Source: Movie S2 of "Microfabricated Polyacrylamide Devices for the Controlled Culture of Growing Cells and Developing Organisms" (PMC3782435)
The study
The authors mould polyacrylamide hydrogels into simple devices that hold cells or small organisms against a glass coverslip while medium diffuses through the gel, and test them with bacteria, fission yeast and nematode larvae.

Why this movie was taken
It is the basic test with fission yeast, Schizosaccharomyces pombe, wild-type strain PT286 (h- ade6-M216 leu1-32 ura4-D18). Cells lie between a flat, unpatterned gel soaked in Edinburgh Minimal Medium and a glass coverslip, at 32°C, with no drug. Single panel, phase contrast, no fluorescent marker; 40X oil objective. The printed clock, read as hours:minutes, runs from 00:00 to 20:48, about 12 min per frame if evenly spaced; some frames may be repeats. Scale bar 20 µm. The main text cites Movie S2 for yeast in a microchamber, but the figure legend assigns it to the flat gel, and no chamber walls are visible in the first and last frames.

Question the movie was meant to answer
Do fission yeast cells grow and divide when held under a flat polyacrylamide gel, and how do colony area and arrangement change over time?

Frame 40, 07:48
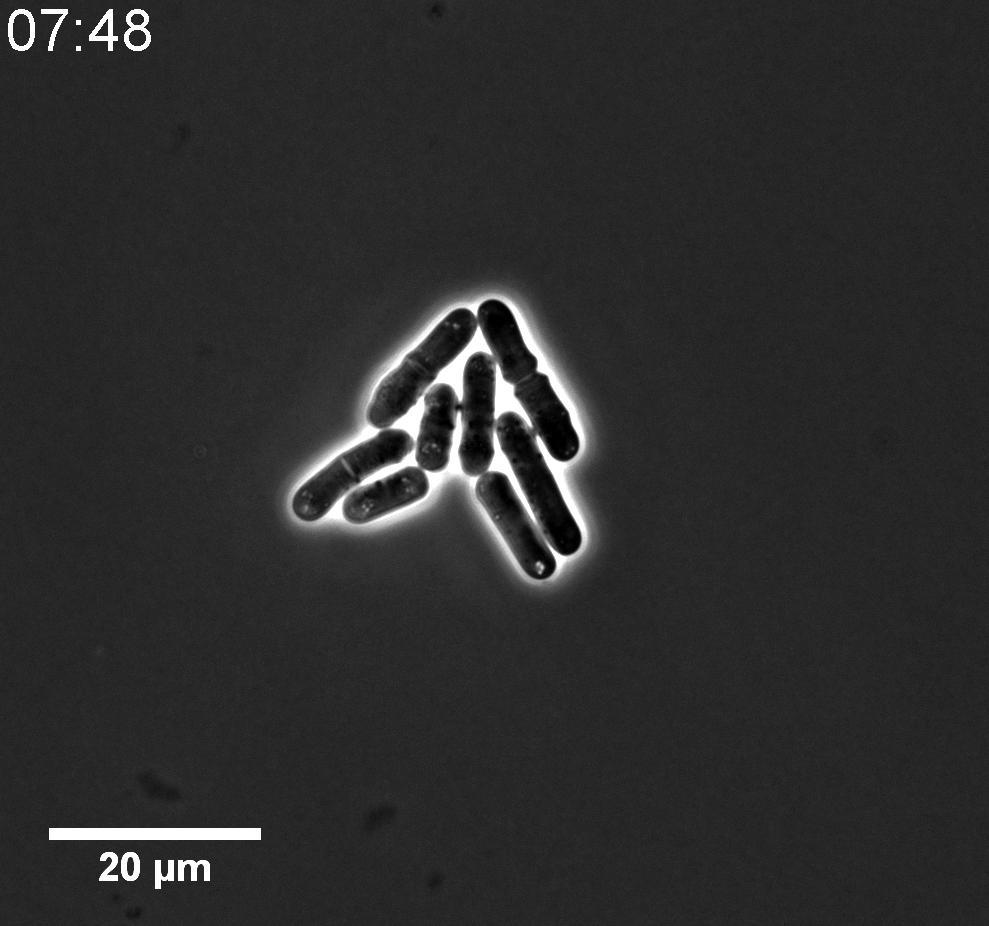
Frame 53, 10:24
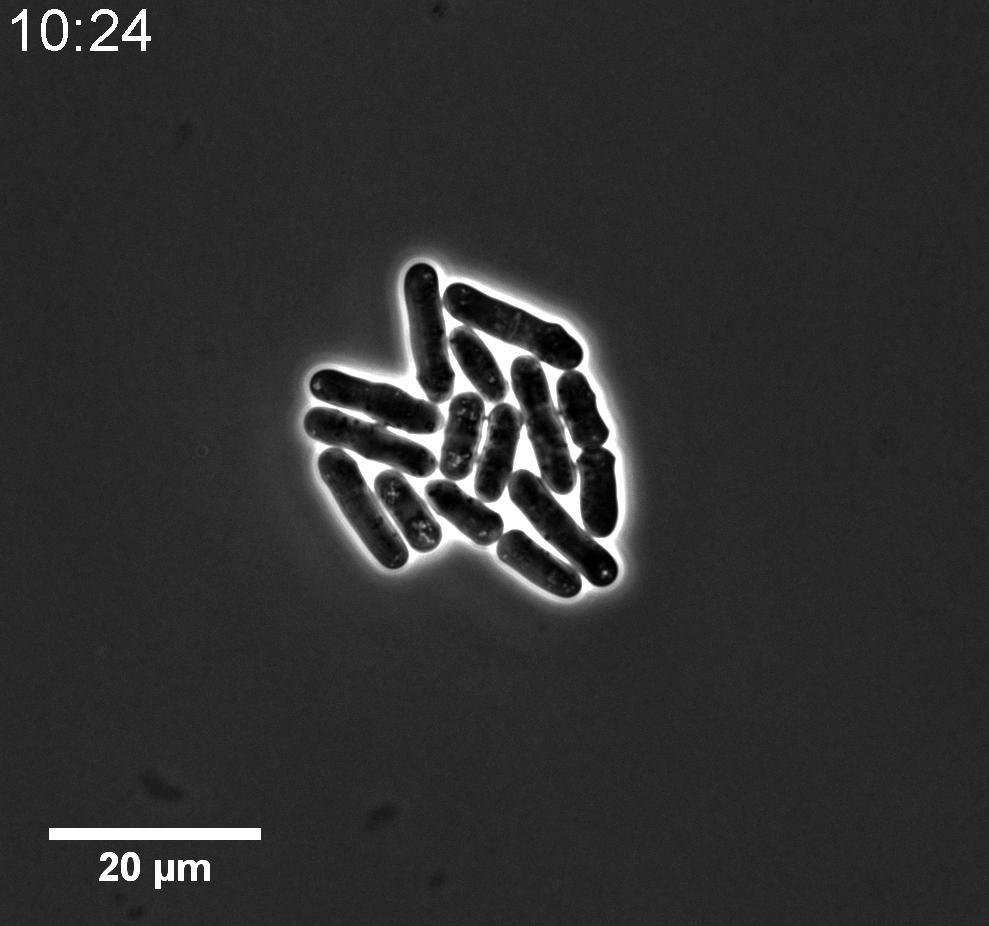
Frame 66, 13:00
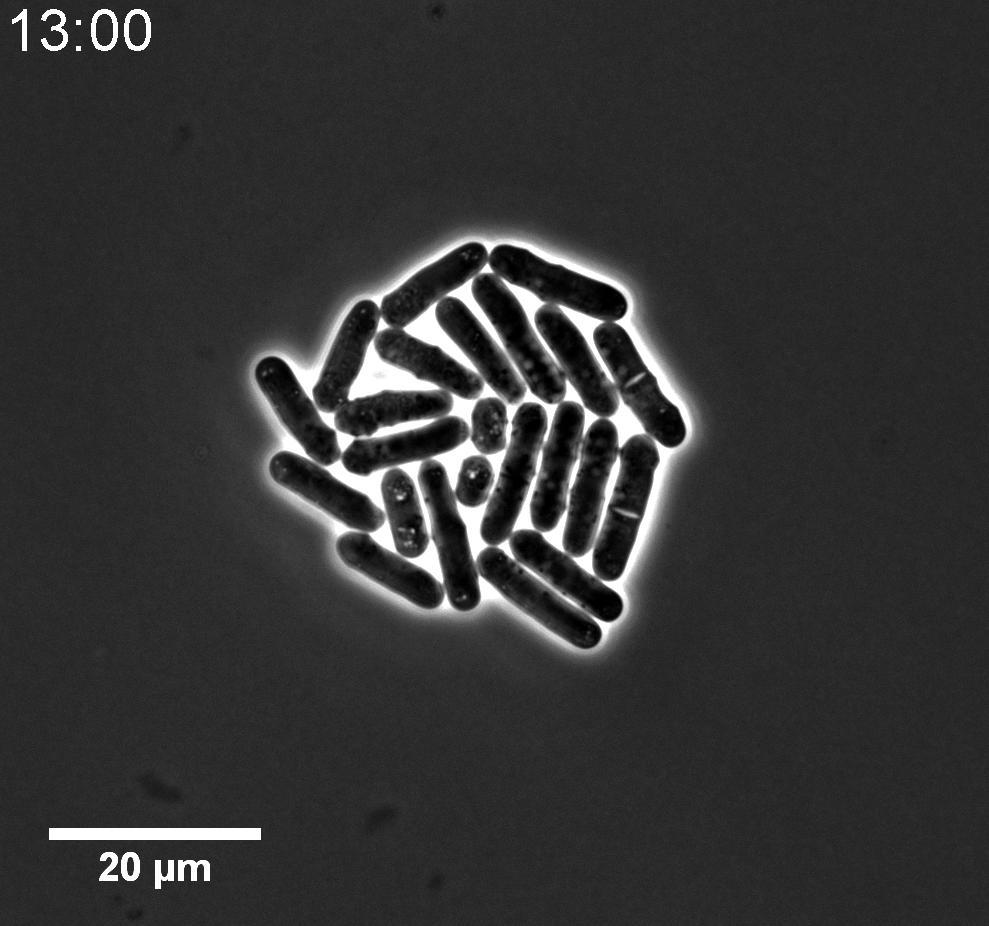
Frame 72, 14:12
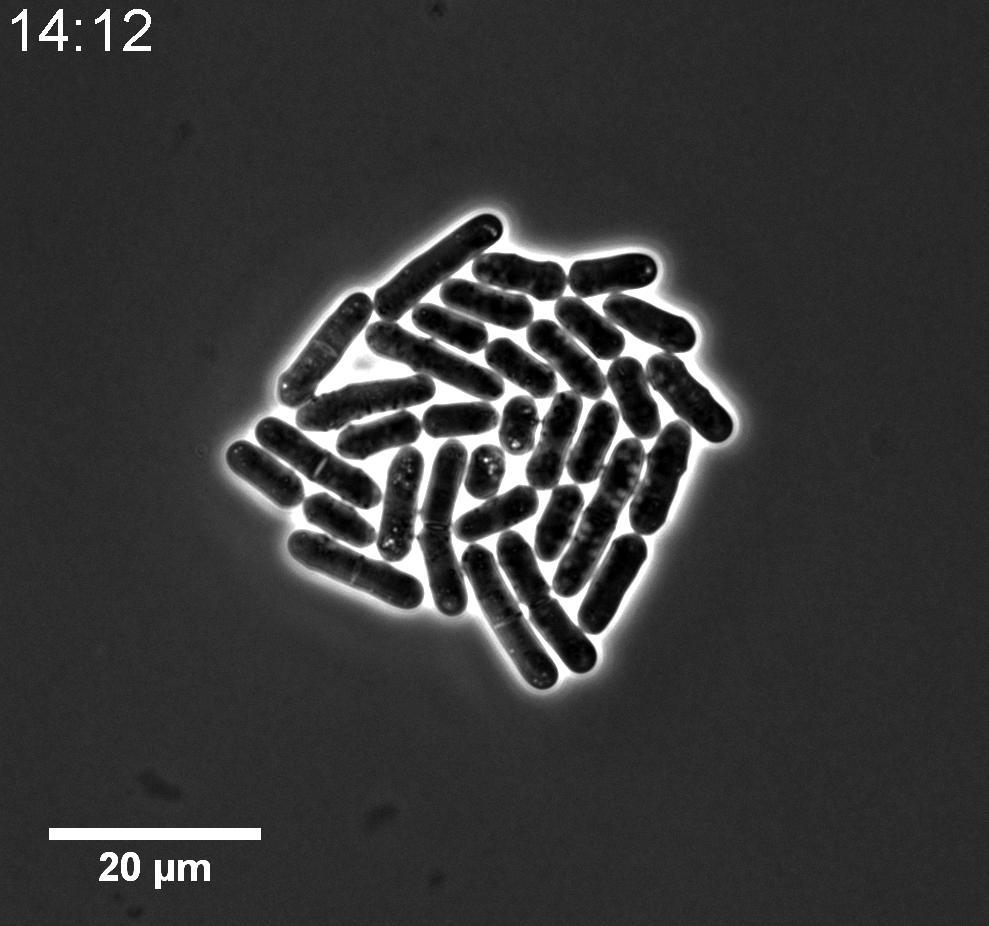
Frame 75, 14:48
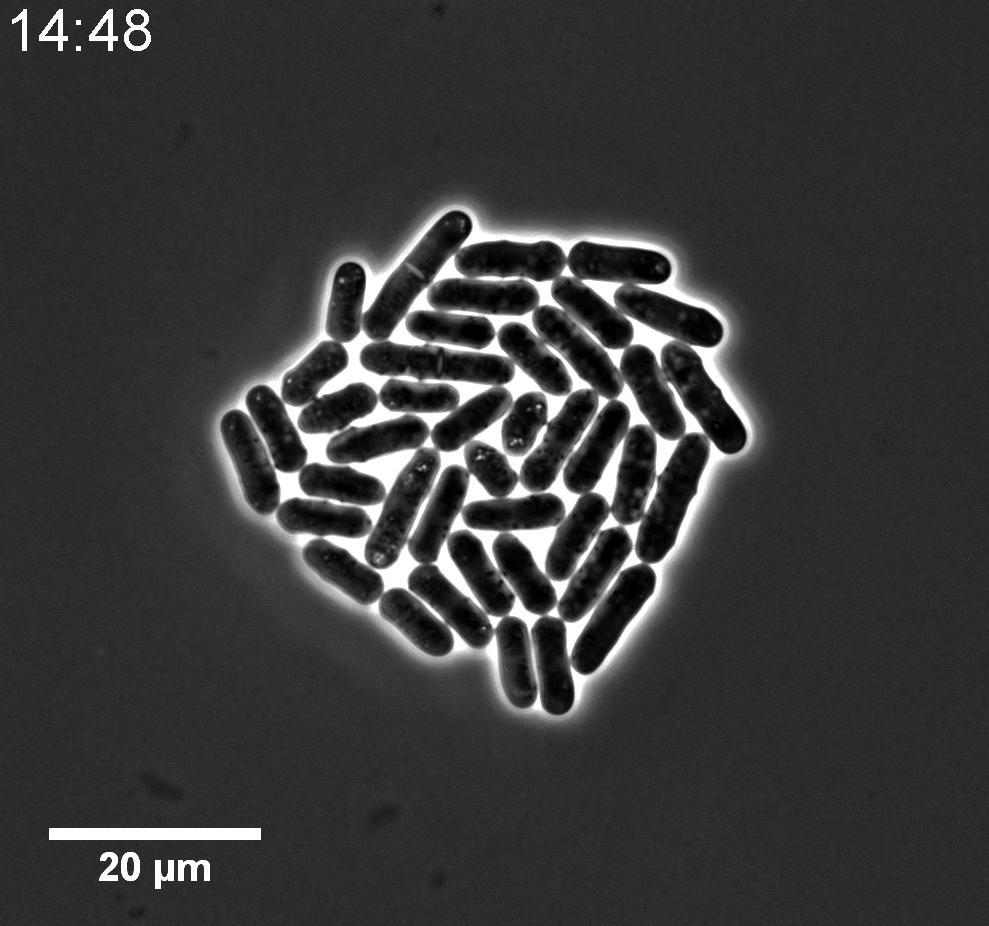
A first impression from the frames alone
Two separated sisters leave a 7 h stall at about the same time, by different routes. Seen: both sisters are born by about 06:00, stay near 8 µm and fill with phase-bright inclusions from about 07:48-08:48. By 12:24-13:00 one septates without growing. From 13:00 to 14:12 the other starts elongating again (about 8.5 to 11 µm), and the short daughters also begin to lengthen by 14:48. The notes report recovery but not this coincidence. Inference: growth barely diluted anything during the stall, so release at a similar time suggests a repair or adaptation process started in the mother that runs for a set time, or a shared external trigger. Growing neighbours argue against a colony-wide trigger. Recovery of both sisters also argues against gross reciprocal chromosome loss, because a haploid that lost a chromosome would not be expected to recover. One pair cannot exclude chance.

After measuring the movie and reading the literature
Two stalled yeast sisters restart within an hour
Two sister fission yeast cells stopped growing at birth for about seven hours while their neighbours kept dividing, then restarted roughly an hour apart, one by dividing at its small size and the other by lengthening, but this single pair cannot show that the restart was timed.

The timing claim is untested: it needs many stalled sister pairs with stress and nuclear markers, and there is one pair here.

What is seen is clear. In a microcolony growing from two founders under a flat gel, one mother cell elongates and divides, yet neither daughter grows: 1 of 4 sister pairs at the 8-cell stage. Sister A stays at about 8.1 µm and sister B at about 8.2 µm from their separation at 05:48, with slopes indistinguishable from zero, while two control neighbours add about 4 µm in 2-2.4 hours. From about 07:00-08:30 both pale and fill with phase-bright inclusions, rarely approached by other cells in the sampled frames.

They leave the stall differently. A places a septum at 12:12-12:24 without elongating and splits by 13:00 into cells of about 4.5-4.8 µm. B begins to lengthen at about 13:07-13:30, reaches 13.9 µm and divides around 16:12. A's daughters lengthen only from about 13:40-14:20 and septate around f95-99. The first reader's coincidence is confirmed only as an approximation: restarts are roughly an hour apart after stalls of 6.5-7.5 hours, and the order depends on whether septation or growth is taken as release.

Does this call for a timer set in the mother? The shared onset points to the mother or her division (inference). The shared exit adds little. Under assumed models, independent exits fall within an hour 12-47% of the time. Against sharing, the one stalled cell found in the chamber movie had a sister that grew and divided; it was not seen to recover, so it cannot test release time.

A shared signal stays possible: the sisters lay close together at release, and leu1 cells in minimal medium can be rescued by secreted factors, but neighbours of the same genotype grew throughout. Lasting chromosome loss is unlikely given recovery; repairable damage is open. A's division without growth also resembles a starvation response (abstract).

The source passages and Figure 4 show smooth colony growth and no stalled cells. The nearest paper I opened describes synchronous death of separated fission yeast siblings amid healthy neighbours, with the trigger in a common ancestor. What is left as new is one unprovoked, reversible case: a tidy lead, not evidence for a timer.

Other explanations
1. Inherited timed repair or adaptation of shared duration (about 12%). For: similar stall lengths; inclusions fall in B as growth restarts. Against: n = 1; the order depends on the marker (A first by septum, B first by growth); chance 12-47%; the S3 stall was not shared.
2. Shared local or colony-wide release signal (about 15%). For: A and B lay about 6-7 µm apart at release; leu1 auxotrophs in ammonium-rich EMM can be rescued by secreted factors (PMC4759587). Against: neighbours of the same genotype grew throughout; no step in background grey. Colony doubling times were too noisy (2.8-7.3 h) to exclude a small step. Supplements are not stated in the passages read.
3. Genetic change such as DNA damage or aneuploidy (about 10%). For: would hit both sisters at one division. Against: both resume and progeny divide, which argues against lasting essential chromosome loss. No nuclear marker, so repairable damage stays open.
4. Starvation-like quiescence (about 7% as a separate cause): nitrogen-starved fission yeast divide twice without growth (PMC9820488, abstract), so A's small division may belong to the arrest and not to recovery. It also weakens A's septum as a release time.
5. Artefact (under 2%): scale, controls and continuous tracking exclude it.

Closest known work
NEAREST, OPENED: PMC5478097 (Nakaoka and Wakamoto 2017; passages). About 80% of spontaneous fission yeast deaths were of the swollen type, in almost all of which siblings died together, also when spatially separated while surrounding cells divided; the trigger is placed in the common ancestor. Same: species, lineage-shared defect, healthy neighbours. Differs: here the sisters stop without swelling and recover. It also reports a lag and recovery after peroxide, which is induced. LEFT AS NEW: one unprovoked sibling pair with a reversible stall.
Opened by passages: PMC4759587, leu1 cells in EMM rescued by secreted factors; population assays.
Seen only as search abstracts: PMC5597794 (commentary on the 2017 work), PMC5332158 (fission yeast die without classical ageing), PMC8221806 (density and growth arrest), PMC9820488 (division without growth under nitrogen starvation), PMC6433297 and PMC4557116 (slow-cycling human cells; slow-growing isogenic cells).

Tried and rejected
Duplicated frames: none. Step in background or colony growth at release: none clear, but colony doubling times were noisy. A single sharp release time: rejected, since septation in A, growth in B and growth in A's daughters differ. First segmentation oversplit neighbours and was replaced; missegmented frames (A f63-64 at the septum, B f49 and f69) were not used as lengths. In S3, ridge segmentation failed; a contour fit worked from f23 but leaked at f12-20 and failed on the sister at f26-29, so those values were discarded and the images used. A paired stall in S3 was sought by eye and not found; not every S3 cell, nor every later pair in S2, was tracked.

